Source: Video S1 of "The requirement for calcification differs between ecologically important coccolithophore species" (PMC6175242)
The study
Coccolithophores are single-celled marine algae covered by calcite plates (coccoliths), which are made inside the cell, secreted and arranged into an outer covering, the coccosphere. The authors disrupt calcification in Coccolithus braarudii and Emiliania huxleyi by several methods and examine growth, photosynthesis and cell division.

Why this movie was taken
It is part of the basic description of cell division in living C. braarudii, which had not been directly visualized in live cells before. No calcification-disrupting treatment is mentioned for this movie; the strain used in the study is PLY182g. It is a single panel of transmitted-light microscopy with a colour camera; there is no fluorescent marker. Cells were on a cooled stage (16-17 °C) in the dark, lit only briefly for one image every 5 min. Frame labels give minutes passed, from 0 to 480 (the legend says about 7.5 h). No scale bar is visible in the first or last frame.

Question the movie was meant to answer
What happens to the cell's shape and to the arrangement of its coccoliths over the hours around cell division?

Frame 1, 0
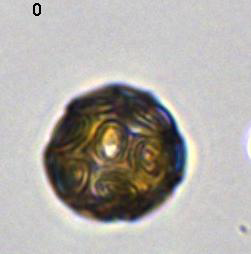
This is a single *Coccolithus braarudii* cell wearing a complete coccosphere, and it has not visibly begun to divide. Its outline is close to round and slightly faceted where plates meet at the rim. The shallow notches there look like joints between neighbouring plates rather than a cleavage furrow. Several oval coccoliths face us, their concentric rings marking the shields and central area of each plate. Pigmented cytoplasm, probably chloroplast, shows through the thinner centres, while strongly refracting calcite hides the nucleus, so the mitotic stage cannot be read.

From other work, each coccolith crystallizes on an organic baseplate inside a Golgi-derived vesicle, is secreted by exocytosis, and is fitted into the covering. Its two shields, joined by a short tube, let neighbouring plates overlap and interlock. This plated stage is diploid and non-motile, and it multiplies by mitosis, with division in many coccolithophores falling largely in darkness.

That creates a mechanical problem: the cell must change shape and split inside a shell of rigid plates, then leave both daughters covered. The plates could slide over one another as the cell deforms, or the shell could open or shed plates. The movie tests this by following cell shape and coccolith positions through division.

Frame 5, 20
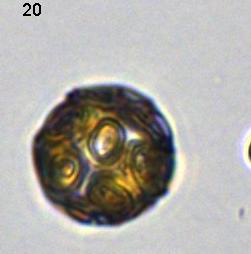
The cell has not visibly begun to divide. It remains nearly spherical, with no lasting elongation or furrow, and the lower rim notch has not deepened, which strengthens the earlier reading of it as a joint between plates. Any nuclear preparation for mitosis would still be hidden by the calcite.

The coccosphere stays closed and its facing coccoliths keep the same neighbours, although their tilts and apparent spacing change. The lower plate now faces us more squarely, and the seams around the central plate look wider. Those seams widened by 10 min, narrowed at 15 and reappeared at 20, so they do not show the shell steadily opening. Slight rolling of the whole cell, or a small focus change, would explain most of this. Some give between overlapping shields is possible: they probably interlock without being cemented, which could later let the covering accommodate a changing cell shape. No coccolith is clearly shed or added.

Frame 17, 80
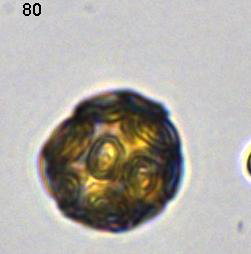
The cell still has not begun visible cleavage, but its coccosphere is being gently rearranged while staying closed. The cell is about as wide as it is tall, as at 20 min, and no furrow crosses it. The facing coccoliths drift together toward the lower left of the cell, and plates formerly edge-on at the upper rim come into view, so slow rolling explains much of the change.

Rolling may not explain all of it. The gap at the upper right of the central coccolith closes by about 50 min, while spaces between that plate and its upper-left neighbours become clear by 70–80 min. This suggests that overlapping shields also slide slightly, although changing tilt could contribute. The rim is more angular, with steps at both upper shoulders, probably because plate edges now lie in profile. Early cell deformation could be pushing on the plates, but without sustained elongation that remains a guess. No coccolith is clearly secreted or lost.

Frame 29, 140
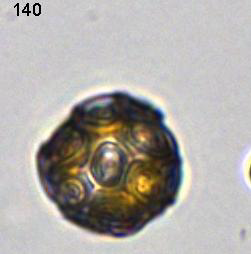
The cell is still in its pre-cleavage shape: it stays about as wide as it is tall, and no furrow appears. The coccosphere around it keeps making small adjustments. The central coccolith keeps the same neighbours, but the space above and to its upper left narrows, mostly by 130–140 min as an upper plate tilts into view, while a clear seam persists on its lower-left side. Spaces closing on one side while one stays open on another fits slight sliding and tilting of interlocked shields, though slow rolling could contribute. The covering is therefore being adjusted without opening, and no plate is clearly gained or lost.

Pigment fades under the central plate from about 85 min, reaches less than half its earlier strength by about 110 min and stays low, while it strengthens under the plate to the right. A loss spread over nearly half an hour and then kept suggests that the chloroplasts are moving aside, perhaps as the cell prepares to divide. Plate rings sharpen slightly over the same period, so a focus change could still contribute. The persistent steps at the rim remain plate edges, not evidence of cleavage.

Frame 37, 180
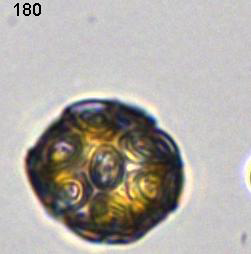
The cell has begun a sustained change of shape, probably the elongation that precedes cleavage. It grows roughly 8% wider from about 155 min while its height barely changes, so it is no longer round in outline. The coccosphere stretches with it: plates left and right of the central coccolith move apart, whereas simple rolling would carry facing plates in the same direction. Some turning of the long axis into view could still contribute.

Between the plates, the seam right of the central coccolith opens from about 160 min as the lower-left one narrows, with the same neighbours kept. This strengthens the case that interlocked shields slide, letting rigid plates cover a lengthening cell without an obvious breach. Underneath, the protoplast is probably lengthening as mitosis separates the nuclei, though these remain hidden.

The upper-right step is now more notch-like, and by 175–180 min an indentation appears roughly opposite, at the lower left. These could mark an early furrow, but plate joints shifting into profile remain possible; no cleft crosses the cell.

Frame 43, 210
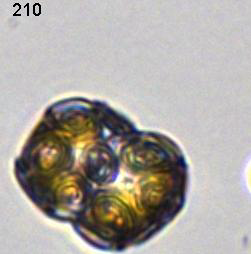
The cell has now begun to cleave. The indentations at the upper right and lower left deepen steadily on opposite sides, most clearly after 190 min, and the waist between them narrows by roughly a sixth while the cell lengthens across it. Such paired, sustained deepening settles the earlier doubt: these are furrow sites, including the upper-right step first read as only a plate edge.

The coccoliths are sorting into two groups along this plane. The central plate keeps its spacing from the lower-left one but separates from the plates of the other lobe, most clearly from the right one and only slightly from the upper-right and lower ones, and these turn to face us as their lobe rounds up. Whole-cell rolling would not divide the plates this way, so they are probably carried by the protoplast surface beneath them.

Pigment lies in both lobes, which fits each receiving chloroplast but does not show when they were shared out. A pale gap widens beside the central plate, just on the lower-right side of the furrow plane, suggesting that shields which overlapped there are sliding apart; no coccolith is clearly shed. The hidden nuclei have probably separated; whether the protoplasts have is unclear.

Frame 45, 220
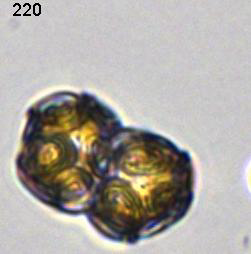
Cleavage is speeding up, and the cell is becoming two rounded, plated daughters. The waist narrows by roughly another sixth in 10 min, mostly in the last 5, while the cell lengthens across it. A nearly continuous boundary now joins the two furrow sites across the face we see. The force beneath is unseen and should not be assumed to be an animal-type actomyosin ring: from genome surveys, the class-2 myosin of such rings is general in animals, fungi, amoebae and their relatives, and otherwise known only from a few isolated branches (PMC5583752). The plasma membranes cannot be seen either, so complete separation is not shown.

The central coccolith settles into the upper-left daughter's covering. It turns from nearly face-on to strongly tilted along the boundary, as if riding the membrane curving into the furrow. The other daughter's plates turn more toward us and close up against it, so the gaps over the waist are closing without visible plate loss. The remaining pale patch lies among the lower-right daughter's own plates. This supports existing coccoliths being shared out and rearranged.

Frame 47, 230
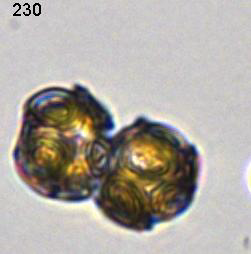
The cell is in the late part of visible cleavage: its daughters now meet across a much narrower neck. The distance between the two furrow sites falls by about a third, mostly in the first 5 min, while the pair lengthens only slightly. A constricting cortex and rounding of each daughter probably drive this together. The daughters still touch, and overlapping plates could hide either a thin cytoplasmic bridge or completed separation.

The coccospheres are also coming apart as units. At the upper cleft, the upper-left daughter's plate stands in profile with its edge projecting freely, while a new step appears on its sister's rim, as expected if shields that overlapped there have slid apart. The upper-left daughter's upper coccolith rolls into view as its lower one turns toward the rim; its sister's plates turn separately. The former central coccolith stays tilted at the junction, its pale centre suggesting little pigmented cytoplasm behind it. Its position could help cover the new surface, with no clear plate loss.

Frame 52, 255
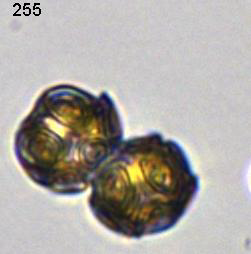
The daughters have finished the rapid phase of cleavage and now reshape their coccospheres while still pressed together. Their contact narrows only by about a tenth after 230 min and their centres hardly move apart, although the pair pivots by about 10°. Whether a thin cytoplasmic bridge remains beneath the plates cannot be seen.

Each daughter's covering is adjusting on its own. In the upper-left daughter, the plate whose edge projected into the cleft swings down against the rim by 240 min, probably as the protoplast rounds beneath it, and a pale gap opens between two of its upper plates by 245–255 min. The lower-right daughter's facing plates travel clockwise, mostly by 250 min, and a pigmented gap appears between two of them. Their angular spacing over the rounded surface ends much as it began, so rolling of this daughter as a whole is enough and sliding is not shown. Since the two coverings turn separately, the coccospheres are probably no longer interlocked.

The former central coccolith turns back to face us by 240 min and stays with the upper-left daughter, which weakens my suggestion that it was covering the new surface. No plate is clearly shed or added, consistent with redistribution of existing coccoliths.

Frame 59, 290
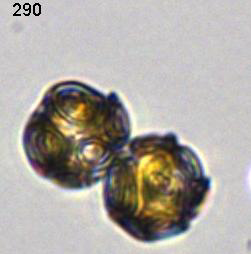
The daughters are easing slightly further apart while remaining in contact, so the slow phase after cleavage continues. Their centres separate by roughly a tenth, mainly by 270 min and with little gain afterward, and the contact between them shortens modestly. This fits two rounded protoplasts pressing less against each other, probably after membrane separation, although overlapping plates could still hide a thin bridge.

The lower-right daughter keeps turning as a unit. Its facing coccoliths shift toward its sister: the nearer plate becomes foreshortened at the junction, the next moves toward the cell's centre, and a plate on the far rim tilts into view. Ordinary rolling explains this well. The pigmented seam between the first two becomes narrower overall but fluctuates, so further sliding is only possible.

The upper-left daughter turns less. By 270 min its former central coccolith comes to face us squarely and the pale gap between its upper plates is largely covered, while its facing plates keep their neighbours. Different turning in the two daughters strengthens the case for two independent coccospheres. No coccolith is clearly secreted or lost.

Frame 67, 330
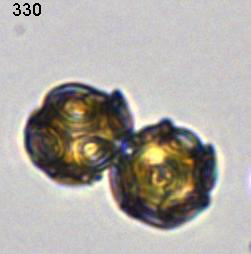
The daughters are no longer moving apart. They stay joined at about the same contact and roll against each other, the lower-right one swinging upward around its sister. The distance between their centres is essentially unchanged, so the slight easing seen earlier has stalled. Plate edges caught on one another, simple adhesion or a thin hidden bridge could hold them.

The lower-right daughter turns further: the plate nearest its sister narrows toward the rim, and its neighbour comes to face us squarely. The long seam between them fades mainly after 315 min, as pigmented gaps become visible around the facing plate. Rolling explains much of this, but modest plate spreading may contribute. Two equal spheres of unchanged total volume would have about a quarter more surface than their parent, but these daughters' outlines imply only about a tenth more than the cell before it elongated. Inherited coccoliths may therefore overlap somewhat less until new ones are secreted.

In the upper-left daughter, the former central coccolith tilts toward the contact by 330 min, keeping its neighbours. No plate is clearly lost or added.

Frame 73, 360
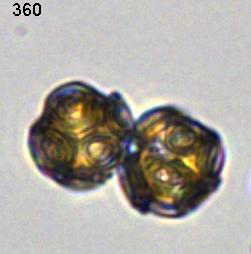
The daughters stay attached while the lower-right one keeps turning, slowly until 350 min and then in a quicker step. Their centres remain about equally far apart as it swings roughly another 10° upward around its sister. Its facing coccolith moves down and tilts away, a plate formerly near the upper rim turns toward us, and the projecting edge at the top is no longer in profile by 355 min.

Most of this motion runs across the line joining the cells, as if the daughter were swivelling on its contact. A small junction of caught plate edges, adhesive surface material or a hidden bridge would permit that, so the turning does not show whether cytoplasmic separation is complete. A cause outside the cells, such as drift or settling, is also possible.

A pigmented wedge between its two facing plates becomes prominent by 360 min; rolling could expose it, but thinner overlap may contribute. The upper-left daughter turns only slightly: its former central coccolith faces us again, with the same neighbours. Both coverings persist, with no clear plate gain or loss.

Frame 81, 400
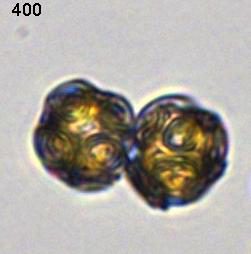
The daughters stay joined and keep adjusting their separate coccospheres, with no sign yet of parting. They are in fact settling slightly back together: their centres are now about 6% closer than at 330 min and the visible contact is broader, so the easing seen after cleavage has not led to separation. A tilt of the pair out of view could contribute. The lower-right daughter swings only 5–7° further upward, so the attachment still holds.

The lower-right daughter changes most between 375 and 385 min, then more slowly. Its upper facing coccolith turns squarely toward us, the lower one becomes foreshortened as it moves down, and another plate rolls over the top, replacing an angular rim with a smoother one. These shared movements fit rolling. The pigmented wedge between plates is largely covered by 385 min, so it was not a lasting bare patch; tilting alone could hide it, but renewed overlap is possible.

The upper-left daughter keeps its facing plates, including the former central coccolith, while the projecting edge beside its sister settles into the rim by about 385 min and a pale gap appears among the facing plates from about 380 min. Slight turning or plates reseating could produce both. The newly visible plate need not be newly secreted, and none is clearly lost.

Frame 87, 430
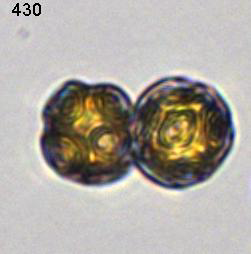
The daughters stay firmly attached and their centres remain equally far apart, while the lower-right daughter swings about 10° more around its sister, mostly between 405 and 420 min, until the two sit side by side. The upper-left daughter's facing plates pivot in the same sense, so part of this swing is probably the pair turning together. That supports a real attachment, but not specifically a cytoplasmic bridge.

The lower-right daughter also rolls: its upper facing coccolith moves to the cell's centre as the lower one turns toward the rim. The projecting edge at its base goes out of profile, leaving a rounder outline that is a few per cent wider, while its sister's becomes slightly smaller. A wider outline does not suggest plates seating closer; rolling that brings more plate edges into profile probably explains it, though a looser covering is possible. From 415 min pigmented cytoplasm frames the facing coccolith on nearly all sides, consistent with thin overlap between inherited plates, though viewing angle contributes.

The upper-left daughter keeps its former central coccolith and neighbours; deeper notches at its rim probably mark joints in profile. No new coccolith or loss is evident.

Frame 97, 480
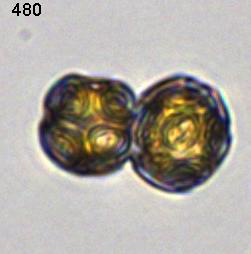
The daughters end the movie still attached, as two separately covered cells still settling their plates. Their centres remain equally far apart, and the upward swing has stopped, with about 5° reversed by 480 min. The contact is therefore flexible but persistent; a hidden bridge remains neither shown nor excluded.

The upper-left daughter rearranges most. A pale gap among its facing coccoliths is widest around 445 min and largely covered by 465 min, as upper plates turn into view and the plate nearest its sister becomes foreshortened. Four coccoliths then meet around a small junction. Rolling explains much of this, but the closing gap suggests plates sliding back into overlap.

The lower-right daughter keeps its facing coccolith central, while plate edges project at its upper rim by 480 min, probably through slight tilting.

Across the movie, the visible coccoliths were shared between daughters, with no clear shedding or exposed bare daughter. New secretion could still occur out of view.

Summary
*Coccolithus braarudii* divides inside a covering of rigid calcite plates that overlap and, from other work, interlock. The covering can therefore deform if plates slide, without breaking. From 0 to about 150 min the cell stayed nearly round, with only small plate shifts and rolling. From about 155 min it widened by roughly 8% by 180 min and seams opened between coccoliths. Opposite furrows deepened clearly after 190 min, and cleavage was fastest between about 215 and 225 min, when the neck lost over a third of its width in 10 min. What drives the furrow is unseen. An animal-type actomyosin ring should not be assumed, because the class-2 myosin it uses is scarce outside animals, fungi, amoebae and their relatives (PMC5583752). The visible plates were sorted between two lobes, and each daughter then rounded up and adjusted its own coccosphere. The daughters eased slightly apart until about 270 min, then settled back by about 400 min and stayed attached to 480 min, rolling and swinging about their contact. No coccolith was clearly shed or added. Nuclei, membranes and the end of cytoplasmic separation stayed hidden by calcite.

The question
The movie answers the question clearly for cell shape and partly for coccolith arrangement. The cell goes from round (0) to elongated (180), then furrowed (210–220), then two rounded daughters in contact (230–480). Its coccosphere spreads and separates into two coverings instead of being discarded. Plates on either side of the furrow move apart with their own lobe, the former central coccolith goes with one daughter (210–255), and neither daughter shows an obvious bare area (360, 480). This fits earlier reports that coverage is kept through division in *Emiliania huxleyi* and that recently divided *C. braarudii* cells are smaller and carry fewer coccoliths (PMC5896503). Plate sliding is well supported from 150 to 230, first by facing plates that spread from about 71° to 95° apart around the cell by 180; later changes are harder to separate from rolling, which is enough for the lower-right daughter at 230–255. This is one cell seen from one side, so hidden plates cannot be counted, and secretion or loss there is not excluded.

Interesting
1. The daughters stay attached for about 4 h after rapid cleavage. Their centres move apart by about a tenth and then return, while the pair pivots through some 40°. This could reflect caught plate edges, adhesive surface material or a cytoplasmic bridge; another haptophyte, *Prymnesium neolepis*, has a large microtubule cable between its dividing cells (PMC5684398). The attachment is fairly certain, its cause unknown. A membrane dye, photobleaching of a cytoplasmic dye in one daughter, or gentle calcite dissolution after division could distinguish these.

2. The coccosphere loosens some 35 min before the furrow is clear, as seams open while the cell widens. The protoplast may push overlapping shields apart. I am fairly sure of the sliding, because rolling cannot change the angle between plates this much, but not of its cause. Pigment fades under the central plate earlier still, from about 85 min, which may mark chloroplasts moving aside. Three-dimensional imaging of calcite, chlorophyll and a DNA dye would relate these to mitosis.

3. Pigmented gaps appear around facing plates after division and some later close. Inherited plates may overlap less over a combined surface that the outlines suggest is only about a tenth larger, then reseat, before new secretion restores overlap. I am unsure, because rolling hides and exposes gaps. Labelling existing coccoliths with calcein before division, then counting unlabelled ones in the daughters, would test this.

